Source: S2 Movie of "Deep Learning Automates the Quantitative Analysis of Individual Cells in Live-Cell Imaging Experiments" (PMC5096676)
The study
The authors train deep convolutional neural networks on hand-annotated microscope images to label each pixel as cell interior, cell boundary or background, and test them on bacteria and mammalian cells.

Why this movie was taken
It is a test of the bacterial network on a time-lapse. The input, S1 Movie, is phase contrast imaging of live Escherichia coli in micro-colonies (the paper names strain MG1655 for its training images; no drug or mutation is mentioned). This file is the network's output for that input, not a raw camera image, and there is no fluorescent marker. Single panel, greyscale: bright most likely means a high score for cell interior, dark means boundary or background; the caption does not say whether this is the score map or a thresholded mask. The black frame at the edges is probably a processing margin. 19 frames, 900 by 900 pixels; frame interval and scale are not given.

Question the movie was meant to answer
How consistently does the network outline individual bacteria from frame to frame, and what happens to the cells and their groups over time?

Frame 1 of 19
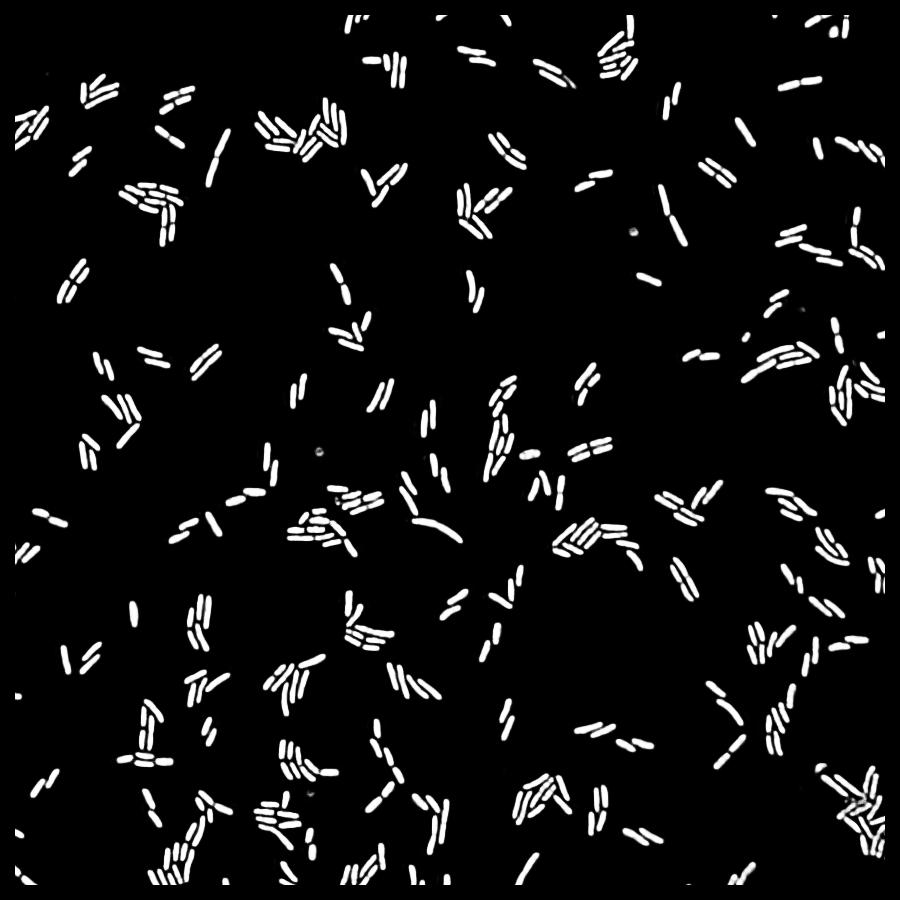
These are live *E. coli*, rod-shaped bacteria seen as a network's score for cell interior rather than as raw phase contrast, so a dark line between neighbours is a predicted boundary and not necessarily a physical gap. In work on this species, each rod inserts new wall along its sides, lengthens at nearly constant width, and divides when the FtsZ ring directs a septum across midcell. On a surface the daughters stay where they were born, so each founder becomes a clonal micro-colony. The movie will test whether the network can keep siblings apart as growth packs them together.

The population already appears a few generations into growth: a few lone rods lie among many pairs, groups of four and clusters of roughly eight or more. Many pairs sit end to end, as expected soon after septation, while others lie side by side or bend into a V, probably because elongating sisters have pushed past each other. Lengths vary severalfold, consistent with unsynchronised cell cycles. One long, curved rod near the centre could be a cell close to division, a filament, or two daughters whose septum the network missed. Small, faint ring-like spots are probably debris, and mottled scores in the crowded lower-right cluster make cell counts there less certain.

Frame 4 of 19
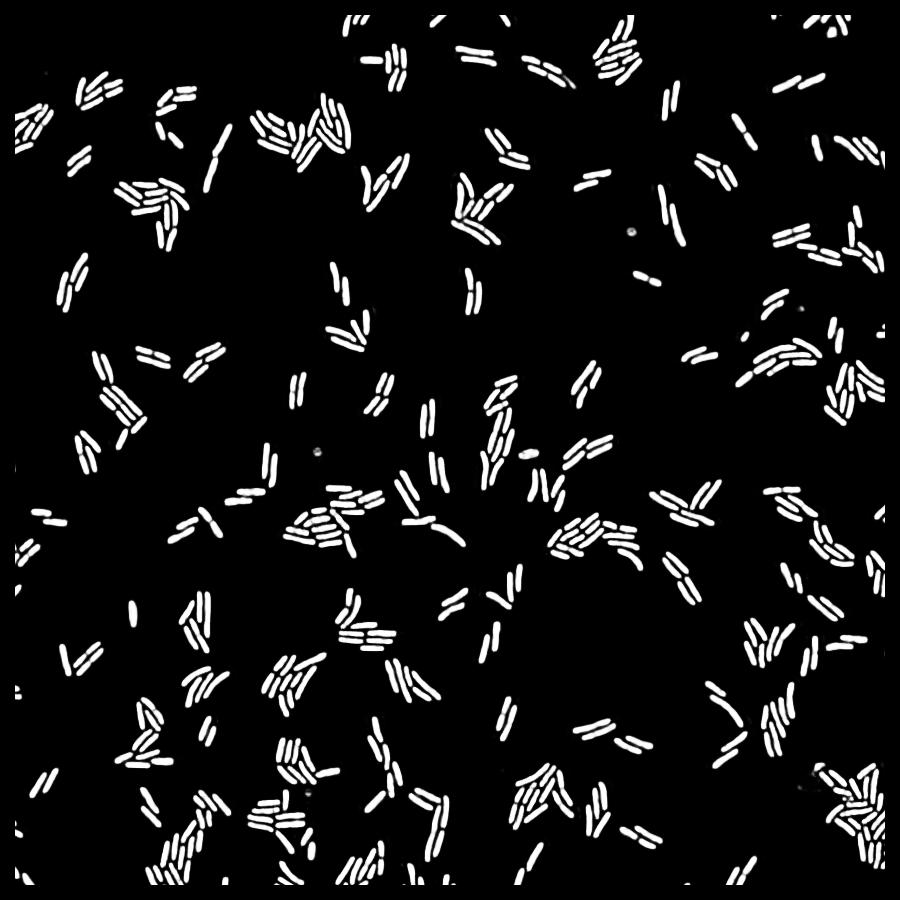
The bacteria are elongating faster than they divide, so the average rod gets longer. Over this interval (15 minutes by the clock of the matching phase-contrast movie) total cell length rises by about a third but cell number only by a fifth, from roughly 395 to 475, and mean length climbs from about 3.6 to 3.9 µm. The cells may still be adjusting to new medium, where growth speeds up before division does.

The long curved rod near the centre separates into two cells that hinge apart, so it was one dividing cell, or two sisters whose septum had been missed, rather than a persistent filament. A few two-cell colonies on the left and in the centre reach four, but in several others only one sister has divided, so sisters share cycle phase only approximately. A lone rod in the upper right becomes two.

Other end-to-end pairs, including several near the centre, now overlap along their flanks. Growth probably pushes the new poles against each other until they slip past, with adhesion to the surface contributing: on agar, nearly all *E. coli* daughters slide side by side, but not in liquid (PMC2818839).

A short rod at lower left and a plump cell right of centre barely change, so they may be dormant or dead; the plump cell is also paler than its neighbours in phase contrast from the start. Rods in the lower-right cluster now separate more clearly.

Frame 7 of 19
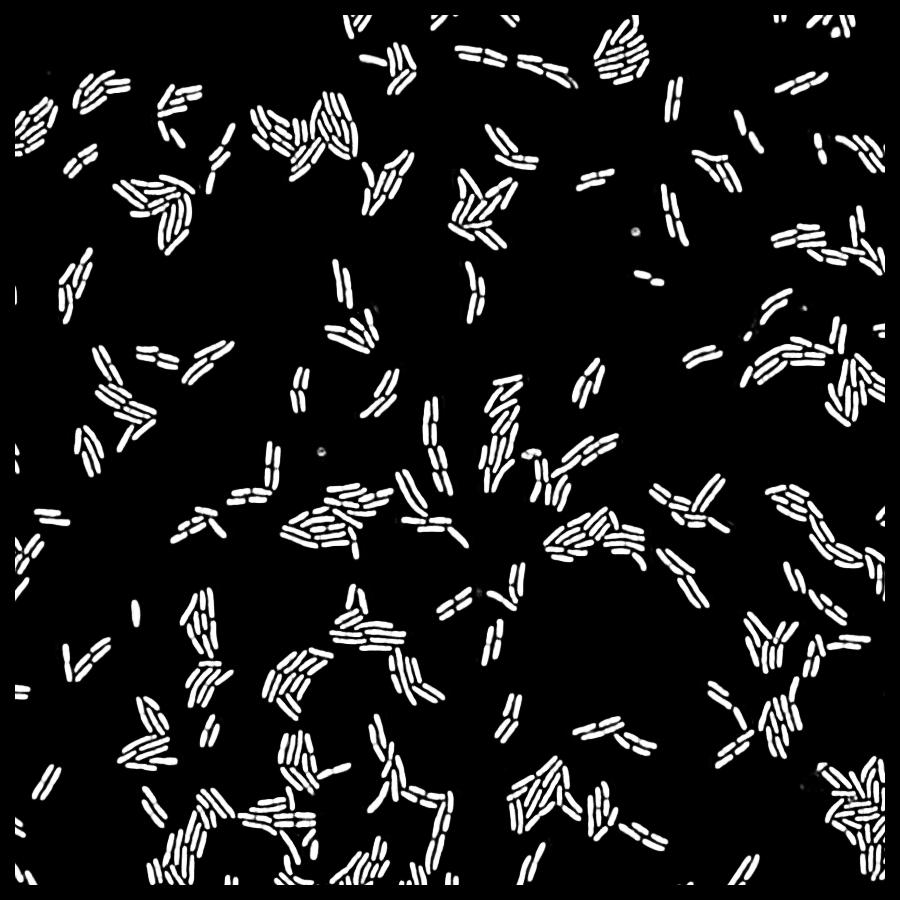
Growth and division continue, but enlarging colonies now run into one another. Several two-cell colonies become four as both side-by-side sisters gain a boundary at midcell, including a pair below and left of centre and one near the centre top. A septum probably underlies each line, because most persist once they appear, the halves then shift independently, and the matching phase-contrast image brightens at the same place.

New daughters reorient quickly. The curved central cell divides early in the interval; its inner daughter tucks along the flank of the neighbouring rod, while the outer one stays at an angle. In a cluster below and left of centre, a protruding rod divides and its outer daughter swings across the cluster's edge, probably levered by elongating neighbours.

Separate groups near there and along the top margin now touch or nearly touch, so proximity no longer reliably marks one clone.

The short rod at lower left still hardly grows, supporting dormancy or death. The plump cell's outline breaks up just as neighbouring rods grow up against it. In phase contrast its body does not visibly change and was already pale at the start, so the network is probably failing on a pale cell rather than reporting lysis now; the cell may have died or leaked earlier.

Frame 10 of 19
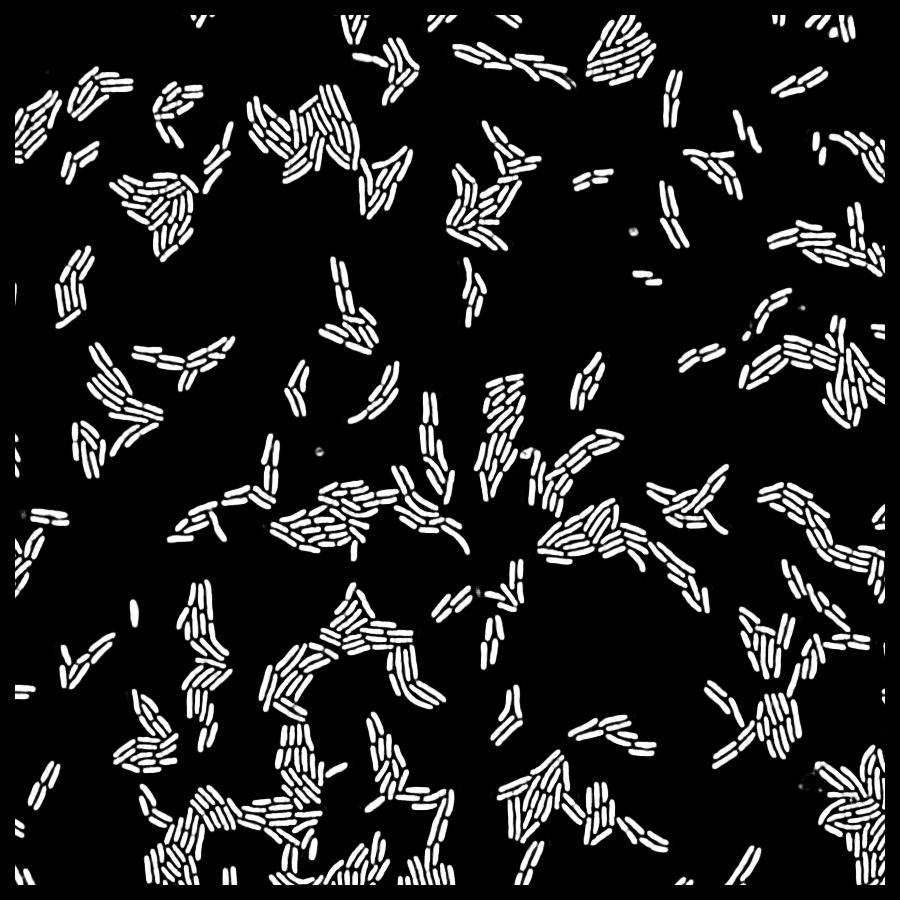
Growth is now joining neighbouring micro-colonies into larger mixed groups, although plenty of open surface remains. Below and left of centre, three groups close into a continuous arch, and the arch's left leg now meets the column beneath it; two groups at mid-left also join. Elongating rods push their colonies' ends outward, so contact usually comes at protruding tips. Some movements look faster than elongation alone: left of centre, a small colony tilts and aligns against the large cluster within one frame. Released mechanical strain, or attraction through a thin liquid film, probably helps.

Division continues, including in a long side-by-side pair above and left of centre that becomes four cells. Sisters still reorient abruptly: on the column's flank, the inner of two end-to-end cells swings against its neighbours while the outer keeps protruding.

The network keeps boundaries between most crowded rods, but its outlines carry no ancestry, so clones must be followed through earlier frames. The short rod at lower left still does not grow.

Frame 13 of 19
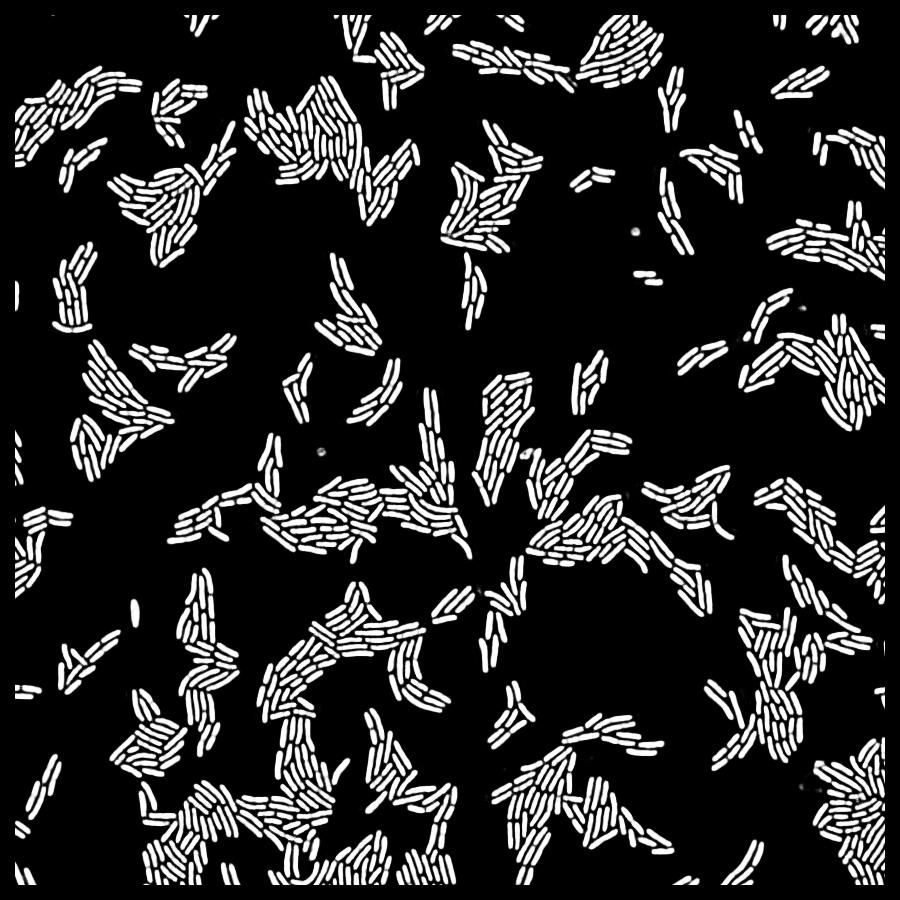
Growth is filling the gaps inside and between micro-colonies, turning open outlines into denser sheets. In the centre-left, elongating rods close the cleft between the large cluster and the neighbouring upright column, and several other neighbours, including groups at upper left, now touch or press together. Within these sheets the rods form parallel patches meeting at sharp angles, probably because each patch keeps its founders' orientation while crowding aligns the cells within it.

Division still relieves bending. The curved rod at the centre-left cluster's tip splits in two; its inner daughter then swings upright while the outer keeps pointing away. The long, bent rods at the end of the arch's right leg gain midcell boundaries almost together, consistent with sisters sharing cycle phase. Beside the column, a rod elongates and pivots steeper, probably pushed by its neighbours.

Two short, staggered cells at upper right lengthen by about a tenth, roughly a third of the typical rate, so they are slow rather than dormant. The short rod at lower left lengthens by only a few percent. Because most other cells keep growing fast, starvation of the whole field cannot explain either case; the slow pair may be damaged or late to recover, and the rod may be dormant or dead.

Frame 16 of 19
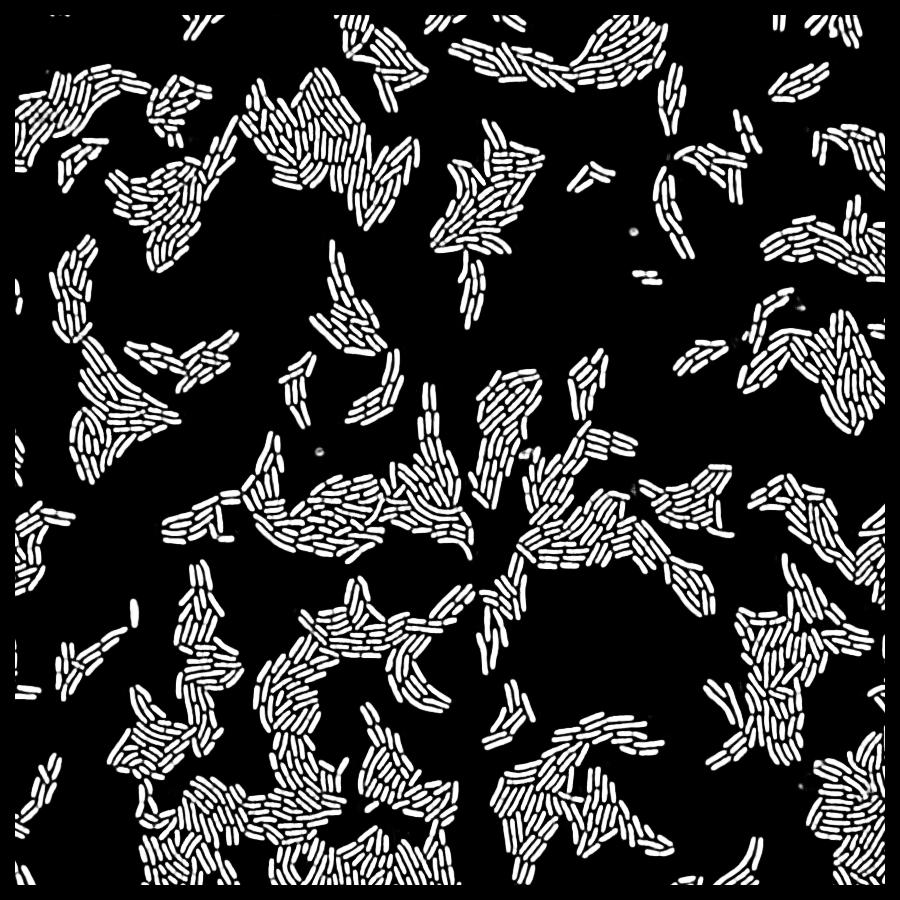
Growth keeps bridging gaps between colonies, but the cells are now dividing faster than they elongate. Individual rods lengthen at a rate that would double them in about 43 minutes, against about 35 at the start, while cell number still rises by a third in 15 minutes, so mean length falls from about 3.8 to 3.5 µm. In culture, *E. coli* also shrink this way when growth slows, most likely as nutrients run low (PMC13018629); here the cause is not measured.

The shortening shows inside the clusters, where many long rods give way to shorter cells as boundaries appear, notably along the arch, whose left leg thickens. A rod at the arch's right shoulder pushes out to meet the small group beside it, and right of centre the upper and lower groups close together while another joins from below. At upper left, a colony's protruding arm reaches the large neighbouring cluster.

Cells at free edges still reorient: the protruding daughter beneath the centre-left cluster folds toward its flank, and the crosswise cells at the base of the upright left colony lose that orientation as it meets the triangular cluster below. Crowding probably turns them toward their neighbours.

The lower-left rod remains almost unchanged as a growing colony's tip approaches it. One of the two slow upper-right cells now forms a midcell boundary, as expected of a slow but cycling cell.

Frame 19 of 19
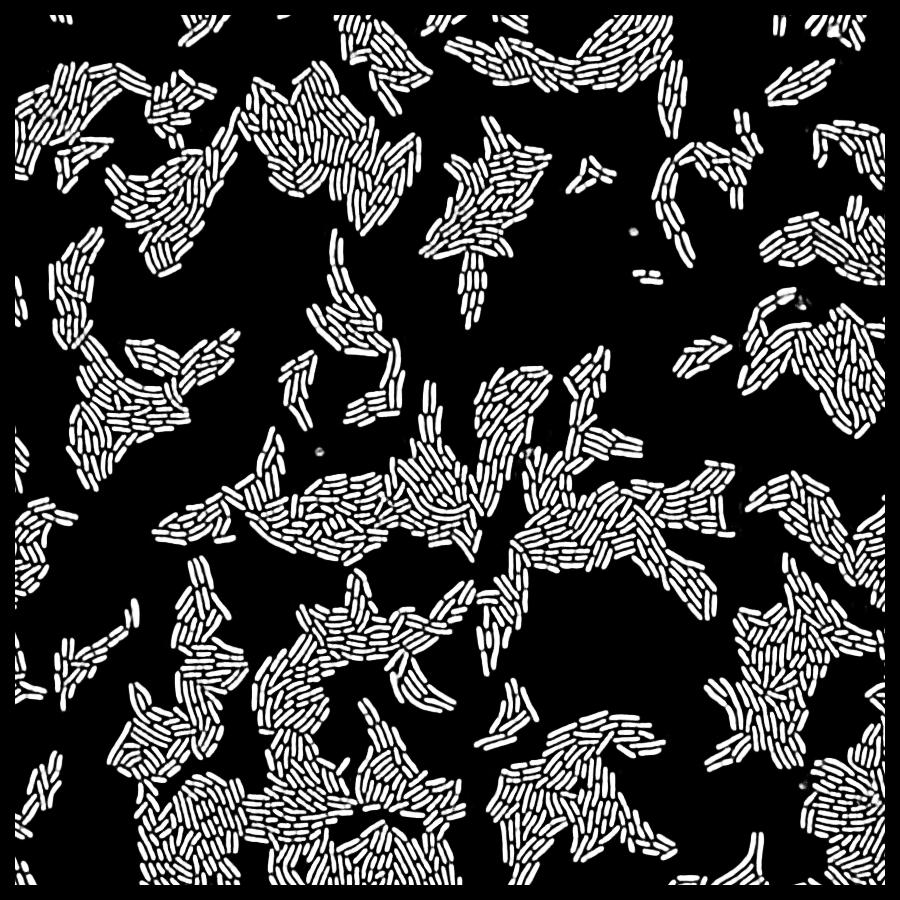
Elongation slows clearly by the last frame, even though colonies still fuse and close clefts. Individual rods now lengthen at a rate that would double them in about 52 minutes, and rods in open areas slow as well as crowded ones, so a change shared across the field, such as nutrient or oxygen depletion, is more likely than crowding alone. Division slows less: cell number still rises by a quarter, and mean length drops to about 3.3 µm.

The centre-left cluster meets the neighbouring upright column, the right-of-centre colonies merge into one sheet, and at left the V-shaped group joins the triangular cluster, whose pointed tip becomes blunter as its cells reorient. Growth can also pull colonies open: where the arch's right shoulder meets its hanging crescent, rods hinge apart and some align with the arch, probably because expanding neighbours lever them. The small V-shaped group at upper right gains cells and spreads into a triangle.

Of the slow upper-right pair, one cell completes division and its halves move apart, while the other still has no midcell boundary, so there are three cells. The lower-left rod still shows almost no growth even as a growing colony's tip reaches it.

Most packed siblings stay separate in the network's output, but boundaries flicker more in these dense sheets than earlier, and mottled patches remain in cluster interiors.

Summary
Unlabelled *E. coli* grow and divide throughout this network score map. In this species, rods lengthen by inserting side wall, then FtsZ directs a septum at midcell. The matching phase-contrast movie carries a clock (5 minutes per frame, 90 in all) and a scale bar. Frame 1 shows a few lone rods, many pairs and small clusters of mixed cell lengths. By frames 4–7, several pairs become four, and newborn cells slip from end to end to side by side, probably because growth pushes their poles past each other. Outlined cells rise from about 395 to 1,770, a little over two doublings of roughly 42 minutes each, and several pairs reach eight to ten cells.

From frame 7, enlarging colonies touch. By frame 10, three groups form an arch, and in frames 13–19 growth closes clefts and fuses neighbours into sheets of parallel patches. Crowding probably aligns cells locally, but can also lever them apart, as at the arch's right shoulder by frame 19. Growth is not steady: mean length first rises (3.6 to 3.9 µm by frame 4), then falls to 3.3 µm by frame 19 as elongation slows from about 1.7 to 1.1 doublings per hour while division slows less. Open surface remains.

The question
Largely answered for consistency, partly for accuracy. The network outlines most rods consistently: across all steps, nearly 900 outlines split in two and only about 50 pairs merge back, though merging rises from about 3 per 100 splits in frames 1–10 to about 10 per 100 in frames 16–19. New boundaries coincide with brighter gaps in the phase-contrast images, so most probably mark real divisions. The lower-right cluster, mottled in frame 1, resolves better by frame 4, but dense interiors and pale cells remain uncertain. Without hand annotation, exact outline accuracy and the moment of septation cannot be judged. The biological part is clear: cells multiply, sisters rearrange, and groups merge (frames 1, 7, 10, 19), after which contact no longer identifies a clone.

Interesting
First, cells shorten late because division outlasts fast elongation. The slowing appears in sparse and crowded areas alike, so field-wide depletion of nutrients or oxygen is likelier than contact. In culture, cell volume falls as growth slows, and regular dilution into fresh medium prevents it (PMC13018629). I am confident of the slowing, not of its cause; continuous perfusion would test it.

Second, slow cells differ. An isolated upper-right rod becomes two short cells by frame 4 and three by frame 19, yet their combined length rises only about 1.8-fold against fourfold for the population, so it is slow but cycling, perhaps after damage or a long lag. The lower-left rod lengthens by only about a tenth in 75 minutes and may be dormant or dead. The plump cell's outline fragments at frame 7, but it was pale in phase contrast from frame 1, so it probably died or leaked before the movie (moderate confidence). Propidium iodide, a membrane-potential dye and later regrowth would distinguish these states.

Third, sisters swing side by side quickly, and many colonies stay angular and branched rather than becoming round. On agar nearly all daughters slide side by side, an effect linked to contact with the gel (PMC2818839), and weaker or less polar adhesion makes *E. coli* colonies more elongated (PMC5856753). The shapes here are clear, the cause is a guess. Faster imaging of adhesin mutants (for example, lacking Ag43 or type 1 fimbriae) on gels of different stiffness would test it.

